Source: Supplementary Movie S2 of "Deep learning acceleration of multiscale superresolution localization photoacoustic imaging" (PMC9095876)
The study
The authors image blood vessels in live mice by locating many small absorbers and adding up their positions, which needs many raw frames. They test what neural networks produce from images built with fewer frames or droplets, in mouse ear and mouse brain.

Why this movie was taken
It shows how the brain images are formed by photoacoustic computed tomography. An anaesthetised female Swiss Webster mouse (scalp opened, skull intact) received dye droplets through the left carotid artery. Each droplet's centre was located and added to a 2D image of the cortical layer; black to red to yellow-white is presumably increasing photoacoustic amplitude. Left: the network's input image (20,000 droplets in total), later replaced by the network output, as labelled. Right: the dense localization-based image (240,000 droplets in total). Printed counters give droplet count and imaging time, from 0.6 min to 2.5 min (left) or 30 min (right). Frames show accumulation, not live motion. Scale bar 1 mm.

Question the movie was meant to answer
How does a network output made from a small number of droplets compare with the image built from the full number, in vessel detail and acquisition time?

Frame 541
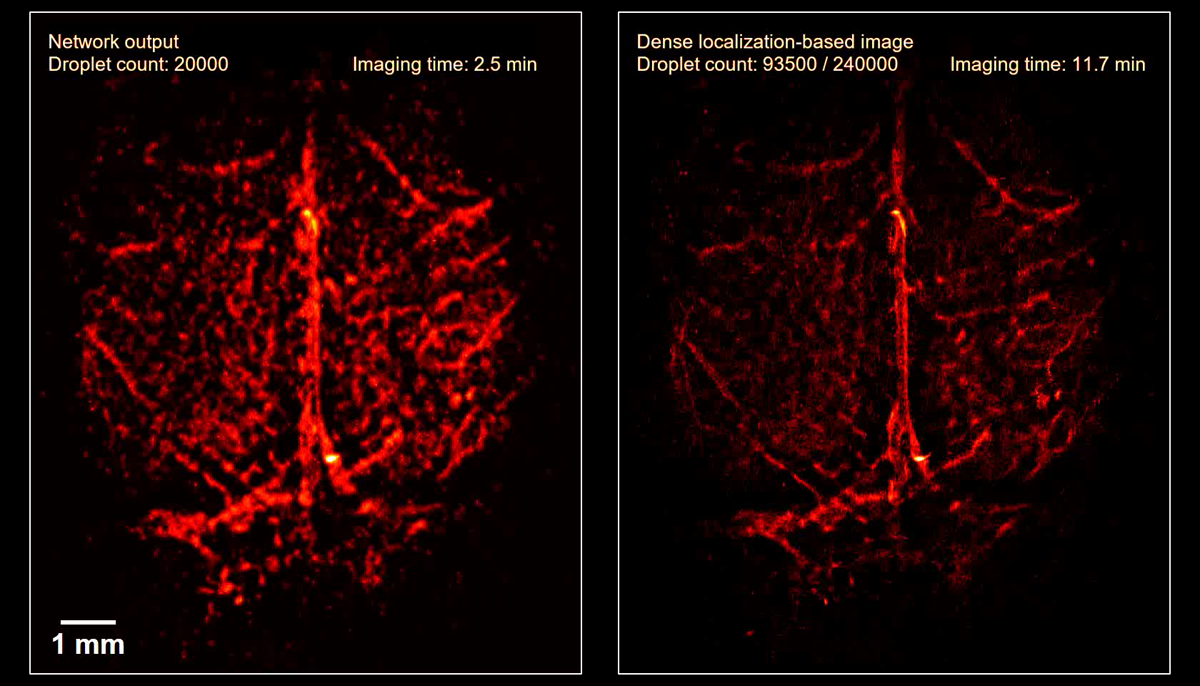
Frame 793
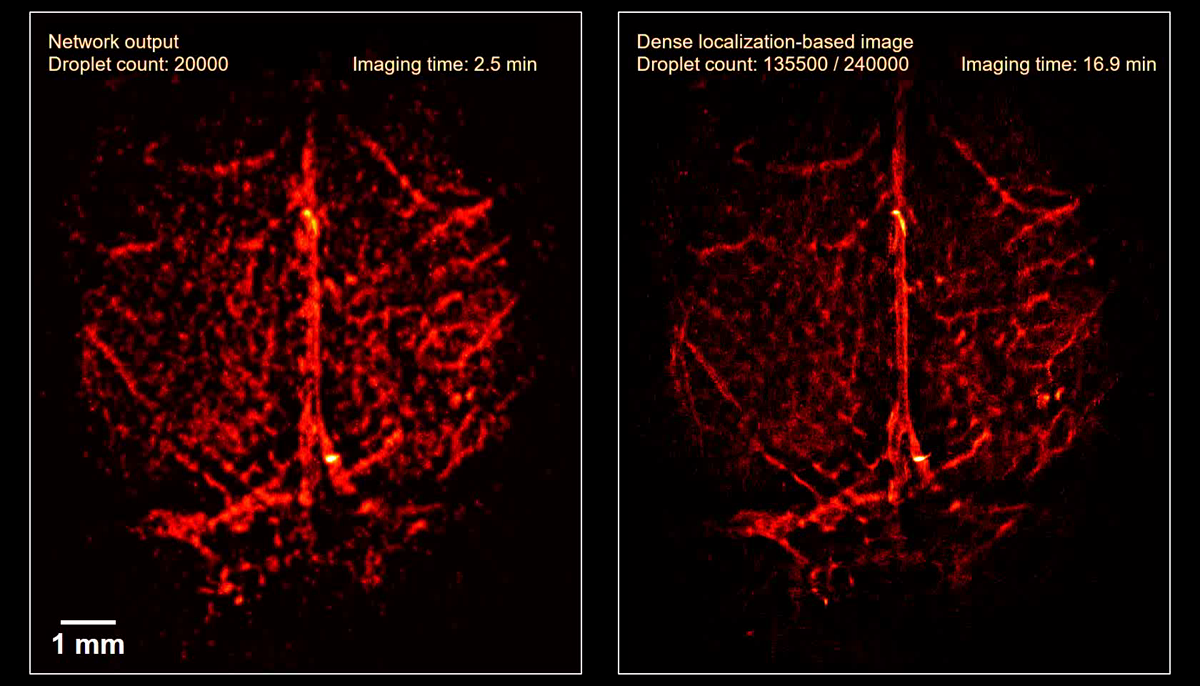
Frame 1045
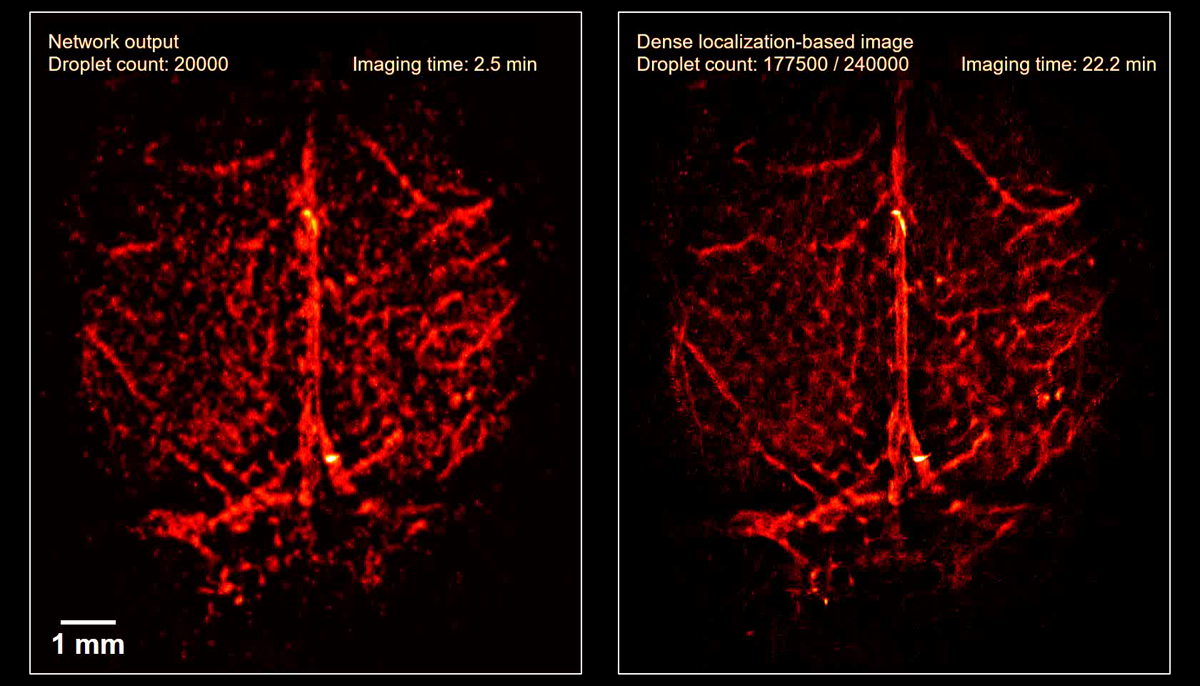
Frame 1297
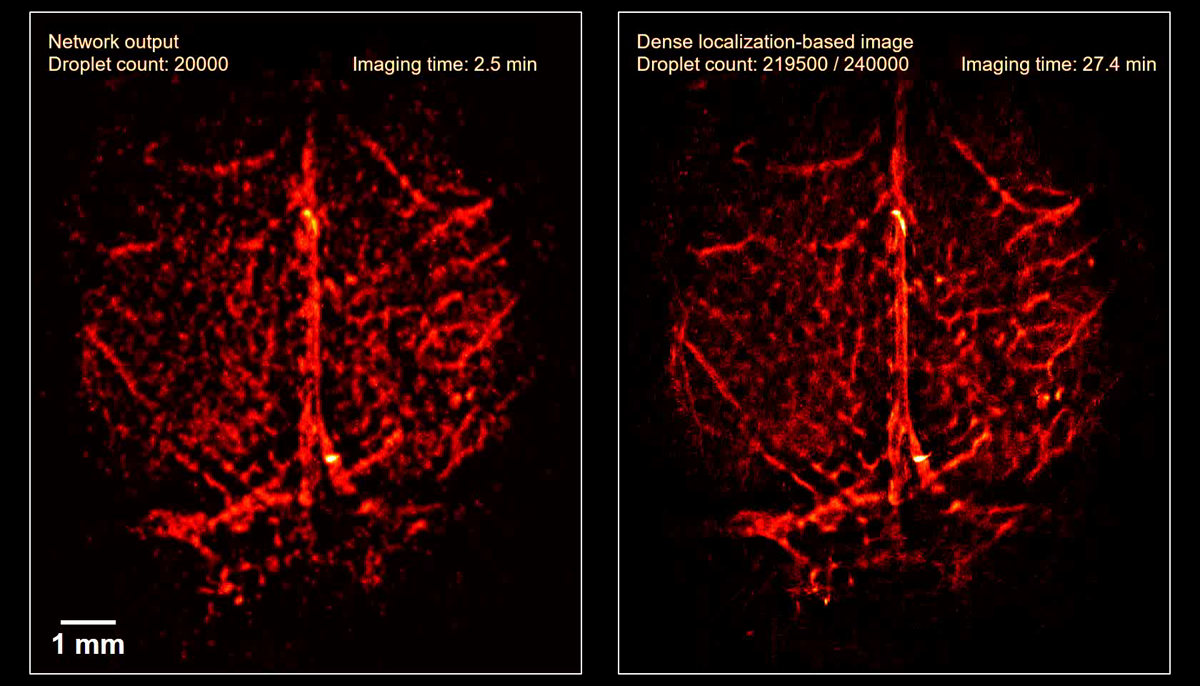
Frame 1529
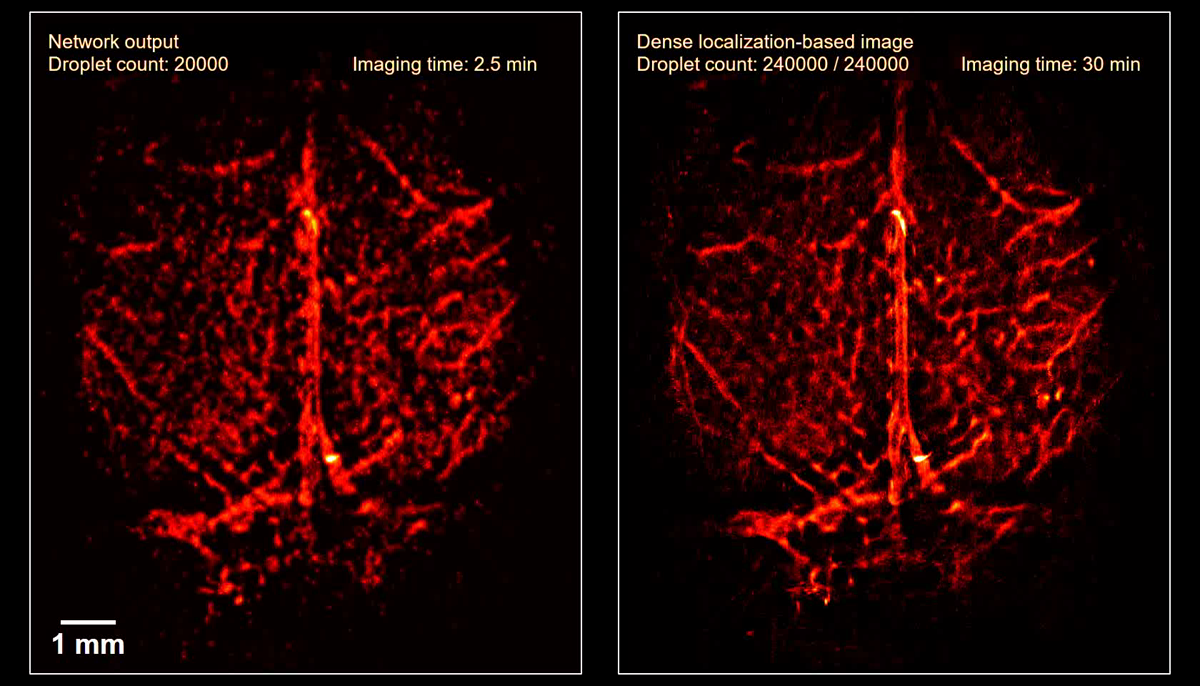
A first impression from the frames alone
The two lines of the midline trunk fill on different schedules, and the weaker one gains faster than steady sampling predicts. Seen: the trunk stays a pair of thin lines. The weaker line, facing the hemisphere with the long sideways arm, gained over 40% between 135,500 and 177,500 droplets and about 30% between 177,500 and 219,500. The stronger line gained about 10% and 5%. Reasoning: if each lumen took a fixed share of droplets and display were linear, both lines should have gained about 31% and then 24%. The strong line falls well short, which display saturation could explain. The weak line slightly exceeds the expectation, which saturation alone does not explain, although a display threshold could. Guess: two overlapping vessels (a sinus and a parallel artery or vein) whose droplet share changed during the scan, or one wide sinus whose margins carry separate streams from different tributaries. In the second case, a shift in hemispheric delivery would appear as uneven filling of the two walls.

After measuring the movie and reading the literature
Brain midline signal moves sideways during the scan
In one mouse-brain map built from 240,000 droplets, new signal along the midline vessel shifted about a tenth of a millimetre to the left as droplets were added (13 of 13 stretches of its paired-line part), so the paired lines are not a steady sample of one fixed vessel; the cause is unknown.

The midline trunk of this mouse-brain map is drawn as two thin lines. The first reader saw the weaker left line gain faster than the stronger right one and suspected a change in droplet delivery.

What cannot be tested comes first. The movie holds no raw localizations, velocities or depths, so no cause is tested. Whether droplets were added in order of acquisition is only weakly supported. There is one animal, and the other movie is an ear.

The reader's direction holds: the weak line gained more in 12 of 13 blocks. The reasoning does not. The gains at the reader's frames were smaller than estimated, the display is compressive, and the codec adds jumps. The strong line has too few brightness-matched windows to test, and the upper weak line is at most mildly high. Much of the two-line contrast is therefore ordinary display behaviour.

The wider midline is not ordinary. New signal after 156k droplets lies left of that before 80k in 13 of 13 blocks along rows 215-409, by about 95 um overall; none of 26 equal-sized control windows moved as far, though 1 of 78 shorter ones did. The right edge gained x1.09, below 52 of 52 long matched windows and all but 6 of 305 short ones, although it did not stall in every block. The far-left track about doubled, above every long matched window. A left arc grew x2.9 while droplets grew x1.54.

Three findings limit this. The front trunk hardly shifts, the fork shifts the other way, and the far-left track also brightens in front of the paired lines. Whole-image drift is excluded by the hemispheres, which move 1-2 px outward, with a recovered control shift. Local displacement remains possible.

The best reading, about even odds, is that overlapping midline vessels were sampled unequally as droplets accumulated. This is inference. The nearest paper, PMC6445830, already reports a hollow sinus, blamed on slow droplets at the wall, and opposite flows, blamed on overlapping vessels. What is left as new is the change during accumulation. A hemispheric shift appears late (left fraction 0.51 to 0.34-0.39), but after the midline change and towards the right, so it is a poor cause.

The source paper does not report it in the text and figures examined. Time-stamped localizations with velocities would settle the matter.

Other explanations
1. Display effect alone. For: compressive display; the strong line is ordinary or untestable for its brightness, and the upper weak line at most mildly high. Against: right edge and far-left track depart in opposite directions from matched windows. Likely for much of the original two-line contrast; about 5% for the whole complex.

2. Rigid drift. For: midline rows 260-330 match best at 9 px left. Against: hemisphere tiles move 1-2 px, outward on both sides; a 6 px control shift was recovered there to within 1 px; front trunk still, fork moves right. Below 5%.

3. Local displacement or swelling at the midline. For: the small outward movement of both hemispheres; the graded shift in 11 of 13 blocks. Against: midline tiles give inconsistent vectors, some at the search limit; dips between lines stay at fixed x. About 25%.

4. One sinus with separate wall streams. For: the parent paper's slow-wall account of the hollow sinus. Against: late signal lies outside the early pair and includes an arc. About 10% as a full account.

5. Shift in hemispheric delivery. For: left fraction of hemispheric increment falls from about 0.51 to 0.34-0.39 late. Against: that begins after the midline shift, and the gain is on the right. About 10% as the cause.

6. Detection competition (threshold at 1/4 of image maximum, roundness filter), or a droplet list not in time order. About 15-20%; untested. These percentages overlap; they are not exclusive.

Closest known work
Nearest: PMC6445830 (opened at passages and one long section), the parent droplet-localization study with the same preparation (left carotid catheter, 20 Hz, half an hour, about 220,000 droplets).
- Same: the sinus looks hollow, ascribed to slower, easier-to-track droplets near the wall; opposite flow in upper and lower sinus, ascribed to overlapping vessels at different depths; droplets re-infused for 6 s every 4 min.
- Left as new: that the balance across the midline changes during accumulation. Not found in the passages read; its supplementary movies were not seen.

PMC6385220 (opened at passages): ultrasound localization in rat brain. Same: filling followed by vessel over accumulation time. Differs: microbubble passage was overall linear with time under constant infusion.

PMC6592909 (opened): commentary; low frame rate as the main limit, nothing on filling over time.

PMC9095876 (source, opened): not reported.

Other hits in checks were seen only as titles and openings.

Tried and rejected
- Rigid drift: rejected by tile registration with a positive control. A gradient regression failed at the midline (errors larger than estimates) and was not used.
- Infusion cycles as the cause of stepwise growth: rejected; the steps fall on codec jumps about every 150 frames.
- Overlapping-window percentiles overstated the number of controls; replaced by non-overlapping windows.
- Random versus time order: no clear decay at first, decay only at long lags after anchoring to codec jumps. Not settled.
- A first left/right panel comparison used a wrong offset (r about 0.24; the network-profile line there is void); corrected to 589 px, r 0.93-0.96.
- A check failed on an import; rerun as a check.
- Side finding, not the assigned claim: the network output contains structure nearly absent from the displayed input. Left arc: input 14.6, output 222. After regressing out the input and first 80k map, output still correlates with the 156-240k increment, r=0.53 (shift null up to 0.10). A random input differing from the one displayed, weak input lost in video coding, or training on pairs from the same brain could each explain this; not separated.

